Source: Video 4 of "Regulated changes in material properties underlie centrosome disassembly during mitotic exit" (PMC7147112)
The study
The authors use FLUCS, a repeatedly scanned 1,455-nm infrared laser that drives local cytoplasmic flows, to push on centrosomes in living one-cell C. elegans embryos. They ask how the pericentriolar material (PCM), the protein mass around the centrioles, responds mechanically at different mitotic stages. The sample is cooled so that the embryo does not exceed 23°C.

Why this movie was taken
It is the anaphase example in a series covering several stages. No RNAi or drug is mentioned. High flow (40 mW, about 20 µm/min) is aimed through one centrosome; the other is not targeted. The frames do not label which one, nor the scan path or when flow is on. Green is SPD-5, the PCM scaffold protein (GFP-tagged in the caption; the main text says mMaple). Magenta is mCherry::histone H2B (DNA). The grey background appears to be bright-field. Single panel, single confocal plane; clock in min:s, 00:00 to 01:00, about 2 s per frame. No scale bar.

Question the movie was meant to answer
How, if at all, do the shape, integrity and position of an anaphase centrosome change when flow is driven through it?

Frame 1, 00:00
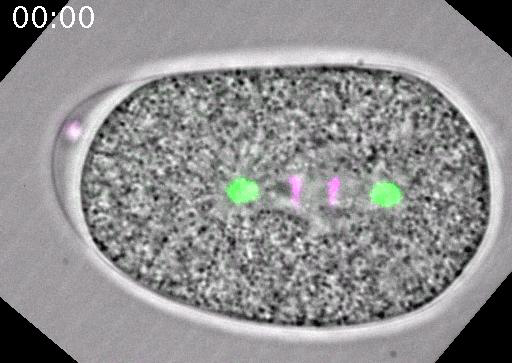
This one-cell embryo is in anaphase: its spindle has already pulled the sister chromatids apart, and H2B marks two parallel chromosome plates with a clear gap between them. Each plate faces a centrosome, whose SPD-5 scaffold surrounds a centriole pair (unlabelled here) and, as known from other work, recruits the proteins that nucleate microtubules. Those microtubules run inward to the spindle and outward as asters toward the cortex, where dynein-based pulling forces tug on the centrosomes, usually harder at the posterior. The H2B-positive polar body beneath the eggshell probably marks the anterior end; on that reading the spindle already sits somewhat posterior of the embryo's centre, as expected for this unequal division. Yolk granules are sparser around the spindle, probably because dense microtubules exclude them.

The PCM must carry these loads, yet it is also due to be dismantled as mitosis ends. In untreated embryos, phosphatase activity and loss of PLK-1 support weaken the scaffold, and cortical pulling then tears it apart. Driving cytoplasm through one centrosome tests how well the scaffold resists force at this point.

For now both SPD-5 masses are compact, similar in size and nearly round, with no gaps or fragments. Neither shows a response to flow, so I can't tell which is targeted.

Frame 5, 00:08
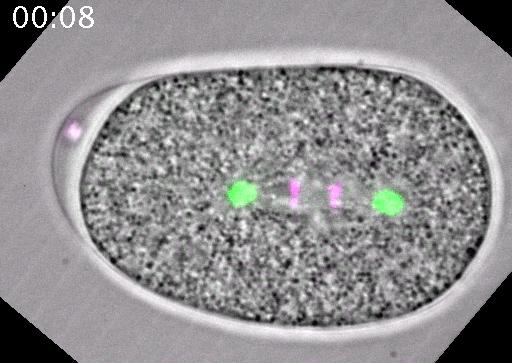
The spindle is tilting as it elongates slightly, because the posterior centrosome is being carried sideways, off the embryo's long axis. It moves by about a quarter of its own width, with the largest step in the last 2 s. The anterior centrosome shifts the same way by about a third as much, and the chromosome plates drift with them while separating a little further, so the spindle is swinging as a connected unit.

Imposed flow is an unlikely cause so far. Yolk granules, which report cytoplasmic movement, stay almost still around the anterior centrosome and form no stream anywhere; those around the posterior centrosome only follow it, more slowly. Imbalanced cortical dynein pulling is the better candidate: in untreated anaphase embryos it rocks the spindle, with the posterior pole swinging most. A reversal would support rocking; 8 s is too short to tell.

The posterior SPD-5 scaffold stays in one piece while it moves, at most slightly slanted, so it is transmitting this load without visible tearing.

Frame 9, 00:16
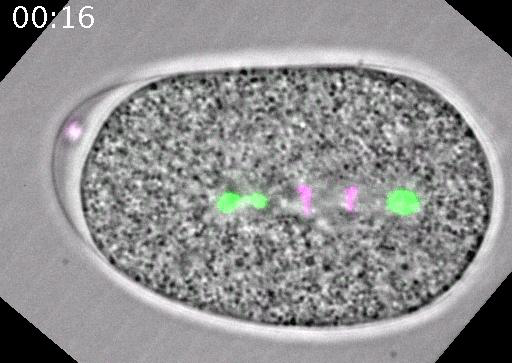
The imposed flow has switched on, and the anterior centrosome is its target. From the 00:08–00:10 interval a stream of yolk granules runs through that centrosome, square to the spindle axis, at roughly 10–15 µm/min (assuming a 50-µm embryo); no comparable stream crosses the posterior one.

The anterior PCM yields within seconds. Its SPD-5 scaffold stretches from about 00:12, then necks into a dumbbell by 00:16, reaching roughly 1.7 times its starting length. It tears along the spindle axis, not along the stream, so flow probably weakens or shears the scaffold while cortical and spindle microtubules pull its halves apart. The inner lobe moves with the spindle and the larger outer lobe toward the anterior. Centrioles are unlabelled, so I can't say which lobe holds them. The posterior scaffold stays round, although in untreated embryos it bears about 1.5-fold stronger pull (PMC5829501).

The posterior centrosome's sideways drift peaks at 00:12 and reverses, as rocking predicts. From 00:12 it and the plates also move posteriorly, the centrosome reaching almost 20 µm/min, while the plates keep separating. This begins just as the anterior scaffold yields, which suggests weakened anterior anchorage; normal posterior displacement could contribute.

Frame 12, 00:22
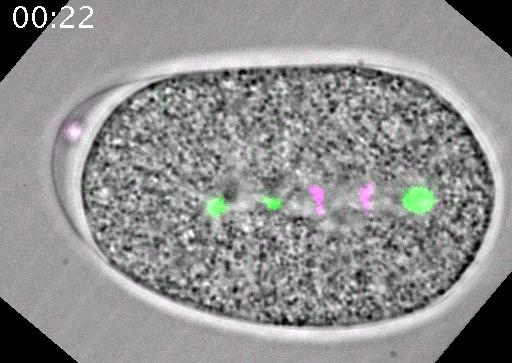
The anterior centrosome has broken in two: its SPD-5 bridge thins by 00:18 and is no longer detectable by 00:20. The two halves end this interval about 1.7 times as far apart as at 00:16 and don't recoil, so the anaphase scaffold is failing under load rather than stretching elastically. The inner fragment keeps a thin tail pointing toward its lost partner and a nearly constant distance from the anterior chromosome plate, so spindle microtubules probably still hold it. The outer fragment moves anteriorly, square to the granule stream that crossed the centrosome, which favours cortical pulling on its astral microtubules over direct carriage by the stream.

The outer fragment loses about a quarter of its signal between 00:18 and 00:22, suggesting that SPD-5 is dispersing, though some may have left the focal plane; the inner one loses little. The posterior PCM stays round and intact outside the stream.

The posterior centrosome, both plates and the inner fragment move posteriorly together, while the plates go on separating at about their earlier pace. This supports weakened anterior anchorage: in laser-severing experiments, freed poles likewise move toward their own cortex, the posterior one about twice as fast (PMC2924899). Normal posterior displacement could contribute.

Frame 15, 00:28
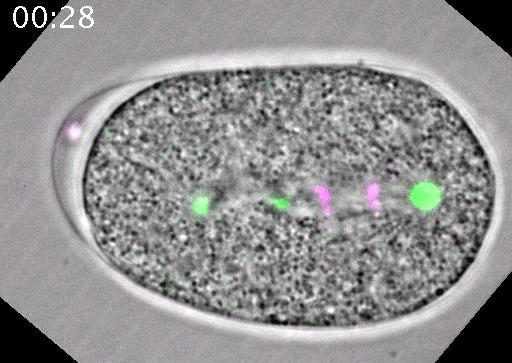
The two halves of the broken anterior centrosome now behave as independent bodies, and the gap between them grows by about 40% in 6 s. The outer SPD-5 fragment travels steadily toward the anterior. Assuming a typical 50-µm embryo, its speed is close to 20 µm/min, but the yolk granules just ahead of it move the same way at only about 13 µm/min. A fragment outrunning the cytoplasm in front of it is more likely being pulled, probably by cortical dynein on attached astral microtubules, than carried. The imposed stream still enters across the spindle axis between the two fragments, so it is not pointing the fragment's way.

The inner fragment moves posteriorly at about half the outer one's speed, nearly in step with both chromosome plates and the posterior centrosome. Plate spacing barely changes, so the spindle is shifting as a unit rather than elongating between the plates, consistent with lost anterior anchorage.

The inner fragment is thinning into a slanted sliver with its tail still toward its lost partner, suggesting ongoing drag or SPD-5 loss. The outer one dims by about a quarter. Neither rounds up again or rejoins, so the damage looks irreversible so far, while the posterior scaffold remains round and whole.

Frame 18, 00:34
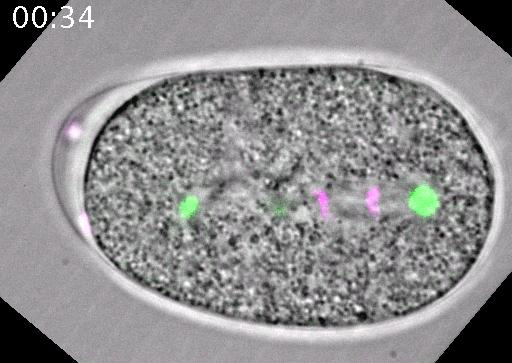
The inner fragment of the broken anterior centrosome is probably disassembling: its SPD-5 signal falls by about 70%, from a bright sliver to a faint, speckled patch, in 6 s while staying beside the anterior chromosome plate. It loses its tail and blurs rather than being carried away, which favours dispersal of weakened scaffold over continued stretching. Defocus remains possible, especially as a second H2B-positive polar body is coming into view, but the neighbouring anterior plate keeps nearly all its H2B signal over the same 6 s.

The outer fragment survives, and its signal rises by about 40%, through refocusing, SPD-5 gain or both. It keeps moving anteriorly at perhaps 14 µm/min by the same size estimate, still a little faster than the granules ahead of it, and elongates obliquely, so it still bears load, probably mainly from cortical pulling. It may hold the centrioles, which would help explain its persistence; nothing here labels them.

The spindle's posterior movement has stalled, with plate spacing unchanged, perhaps because cortical forces near the posterior end now balance. Plates and posterior centrosome shift slightly sideways together. The posterior scaffold becomes a little angular but stays whole.

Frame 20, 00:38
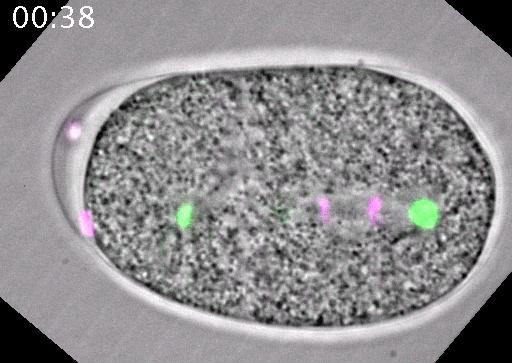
The spindle is swinging sideways again without an intact anterior pole. The posterior centrosome moves across the embryo's long axis by about 40% of its width in 4 s, near 23 µm/min in a 50-µm embryo, while the two chromosome plates shift a little over half as far the same way and keep their spacing. A swing largest at the posterior pole fits unequal cortical dynein pulling, as in normal anaphase rocking. The detached outer fragment also drifts to that side, at about twice the speed of the granules round it, while cytoplasm between it and the spindle streams the opposite way. Neither the pole nor the fragment is therefore simply riding a common bulk flow.

That fragment still creeps anteriorly, but more slowly than before. It narrows and turns more crosswise to the spindle axis, so the net load on it has probably changed direction.

The inner fragment's SPD-5 is now down to a few faint specks beside the anterior plate. The focal plane is shifting as well: the anterior plate loses about 40% of its H2B signal, the second polar body brightens and the granule pattern changes across the embryo. The last of this fading therefore says little about dispersal. The posterior scaffold travels quickly yet stays compact and whole, so moving fast through cytoplasm is not in itself enough to tear it.

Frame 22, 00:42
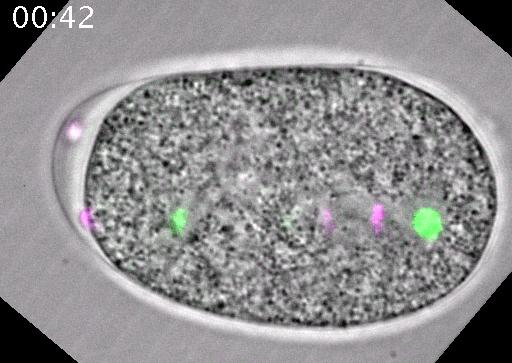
The posterior half of the spindle is now shifting sideways as a unit. The posterior centrosome, both chromosome plates and the faint inner SPD-5 remnant move across the long axis by similar amounts in 4 s, about a third of the centrosome's width, with spacing nearly unchanged. That is closer to translation than the posterior-led swing of the previous interval. With no intact anterior pole to act as a pivot, unequal cortical pulling on the posterior aster could drag everything attached to it. The outer fragment drifts the same way at about half the pace, but the cytoplasm between it and the spindle still moves the other way, so one shared bulk flow is an unlikely explanation.

The remnant keeps its place beside the anterior plate, so it is probably still held by spindle microtubules. That plate's H2B signal has dimmed while the posterior plate stays bright, so the anterior spindle may be tilting out of focus; this weakens my case that the remnant's fading is purely scaffold dispersal.

The outer fragment still creeps anteriorly, as a ragged wedge, without rounding up. The posterior PCM remains whole.

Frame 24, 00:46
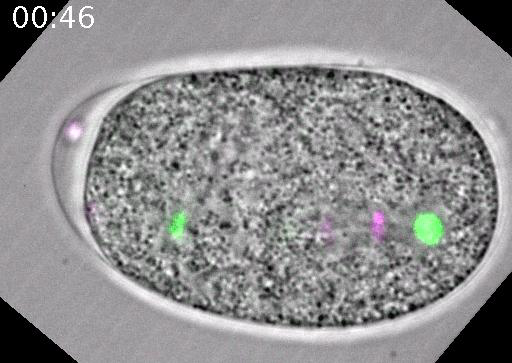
The spindle's sideways drift is slowing at its posterior pole. The posterior centrosome moves about a sixth of its width across the long axis in 4 s, nearly all in the first 2 s. Both chromosome plates move slightly further the same way, so the end that lost its pole is now swinging to catch up, perhaps because the posterior aster is nearing a balance of cortical pulling. Spacing along the spindle axis is unchanged.

The outer SPD-5 fragment has almost stopped moving anteriorly and drifts sideways at a pace similar to the posterior centrosome. Granules around it do not follow, so it is probably pulled rather than carried. It looks darker at 00:44 only because the bright-field background beneath it darkens; its SPD-5 signal does not fall and is about a third higher at 00:46 than at 00:42. Refocusing or SPD-5 gain could explain that rise.

The inner remnant is now barely detectable. The anterior plate and second polar body also dim, so defocus may account for part of this, and dispersal remains unproven. The posterior PCM stays round and whole.

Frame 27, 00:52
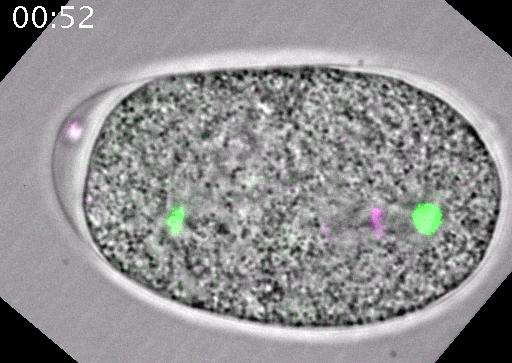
The posterior spindle pole is swinging back toward the embryo's long axis. The posterior centrosome is almost still for 2 s, then accelerates, covering about a third of its width by 00:52. The posterior chromosome plate follows about half as far and the faint anterior plate barely moves, with axial spacing unchanged, so the spindle pivots near its broken end. The slowing I took for an approaching force balance now looks more like the turning point of an oscillation, about 17 s after the previous one near 00:29. That strengthens the case for cortical dynein-driven rocking, still acting on the posterior aster after anterior-pole failure.

Cytoplasm where the anterior pole used to be now streams opposite to the swing, as return flow would, and the imposed stream is no longer recognisable there. The outer fragment shifts the same way as the pole, somewhat faster than the granules round it, so local flow may help move it. Its anterior travel has essentially stopped, and it remains a small wedge.

The inner SPD-5 remnant is no longer distinguishable, but the anterior plate and second polar body fade too, so focal loss cannot be excluded. The posterior PCM turns briefly angular, then rounds up, staying intact through the swing.

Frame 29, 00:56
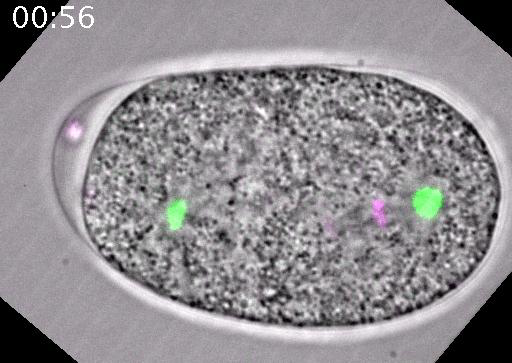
The posterior pole keeps swinging and has almost reached the embryo's long axis. The posterior centrosome crosses about half its width in 4 s, slowing only slightly. Assuming a 50-µm embryo, that is nearly 30 µm/min, faster than the nominal imposed flow, which favours cortical dynein pulling on the posterior aster over passive drift. Cytoplasm farther anterior circulates back the opposite way, as expected if the pole is driving the fluid.

The posterior chromosome plate follows about half as far and turns so that it stays roughly square to the tilting spindle. The anterior plate shifts only slightly, with plate spacing almost unchanged. The posterior half-spindle and the midzone between the plates, seen as a granule-poor zone, therefore still behave as a linked lever, pivoting near the end that lost its pole.

The outer fragment drifts the same way only about a third as far and makes no further anterior progress. It looks slightly fuller and smoother, but has not rejoined the spindle or regained its original size. The posterior PCM stays whole through this fast swing, while the inner SPD-5 remnant remains undetectable.

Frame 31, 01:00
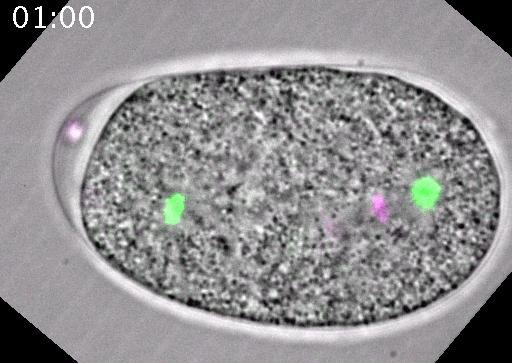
The posterior pole reaches the embryo's long axis and brakes: the posterior centrosome moves about a third of its width, mostly in the first 2 s. The posterior plate moves a little under half as far and the faint anterior plate shows no clear net shift, so the linked spindle still pivots near its broken end. This braking need not mean damping: the previous swing also turned near this line, around 00:29, and the pole was fastest about midway between its last two turning points. Rocking is centred to one side of the axis, so the pole is probably nearing its next turn.

The outer fragment drifts the same way more steadily and creeps slightly anteriorly, remaining a narrow wedge, brighter than at 00:56. A faint SPD-5 haze may be visible anterior to the anterior plate, at the limit of detection; if real, it could be dispersed remnant or remnant returning to focus.

Over this minute the anterior centrosome, the one crossed by the granule stream, stretched, necked and split without recoil or rejoining, while the posterior PCM stayed whole. That suggests the anaphase scaffold is weak enough to fracture under flow, probably with cortical pulling drawing the halves apart; an unflowed anaphase embryo would be needed to separate the two.

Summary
In this anaphase embryo, SPD-5 scaffolds hold the PCM together at each spindle pole while microtubules connect the poles to chromosomes and to dynein-based cortical pulling. At 00:00 both scaffolds are compact and the cytoplasm is still. From 00:08–00:10 yolk granules stream through the anterior centrosome, square to the spindle, which identifies it as the target. Its scaffold stretches from about 00:12, necks by 00:16 and separates by 00:20. The outer fragment travels anteriorly until about 00:44, at first near 20 µm/min and faster than the granules ahead of it, so it is probably pulled. The inner fragment stays beside the anterior plate, becomes specks by 00:38 and is undetectable by 00:52, through dispersal, defocus or both. The plates and posterior centrosome move posteriorly until about 00:28, consistent with lost anterior anchorage. The posterior pole rocks throughout, reversing near 00:12, 00:29 and 00:46 and returning to the long axis by 00:58–01:00, probably through cortical pulling. Its scaffold stays whole. Anaphase PCM is normally being weakened for disassembly, which would explain why it could fracture.

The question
The movie largely answers this. The flowed centrosome changes shape, loses integrity and shifts position: compact at 00:00, dumbbell-shaped at 00:16, two separated fragments by 00:20–00:22, which do not recoil or rejoin by 01:00. This is fracture rather than reversible elastic deformation. The halves separate across the stream, along the spindle, so flow probably weakens or shears the PCM and microtubule pulling draws it apart. The unflowed posterior scaffold is an internal comparison. In the same series, a similar stream through a metaphase centrosome left it in one piece for a minute, although that stream faded after about 00:30; at the metaphase–anaphase transition the centrosome broke. That fits stage-specific weakening, with one embryo per stage. No unflowed anaphase embryo is available, so flow's share against pulling is not established, and the end of flow here is hidden by pole-driven circulation.

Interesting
1. Rocking starts before flow and grows: the posterior pole's sideways excursion is about 1 µm between 00:12 and 00:29 and about 4 µm between 00:29 and 00:46 (50-µm embryo), without an intact anterior pole. One aster may be enough to sustain rocking. I am moderately confident; normal anaphase build-up could also enlarge it. Test: repeat with GPR-1/2 depletion, and with flow stopped after fracture, over a longer recording.

2. The fragments have different fates: the inner one fades, while the outer one's SPD-5 signal roughly doubles between 00:28 and 01:00 as the posterior PCM changes little. Centrioles in the outer piece might protect or rebuild scaffold. Confidence is low, because the focal plane shifts at about 00:34–00:48. Test: z-stacks with SAS-4 and tubulin markers, plus SPD-5 photoconversion to distinguish retained from newly added scaffold.

3. Plate spacing grows by about a quarter by 00:22, continuing through the break, then barely changes. Losing anterior pulling may stop separation, although in 16-cell embryos severing a pole from its chromosomes left chromatid motion largely unchanged (PMC13448692). Confidence is low; tilt of the anterior plate could hide separation. Test: three-dimensional tracking against unflowed controls.

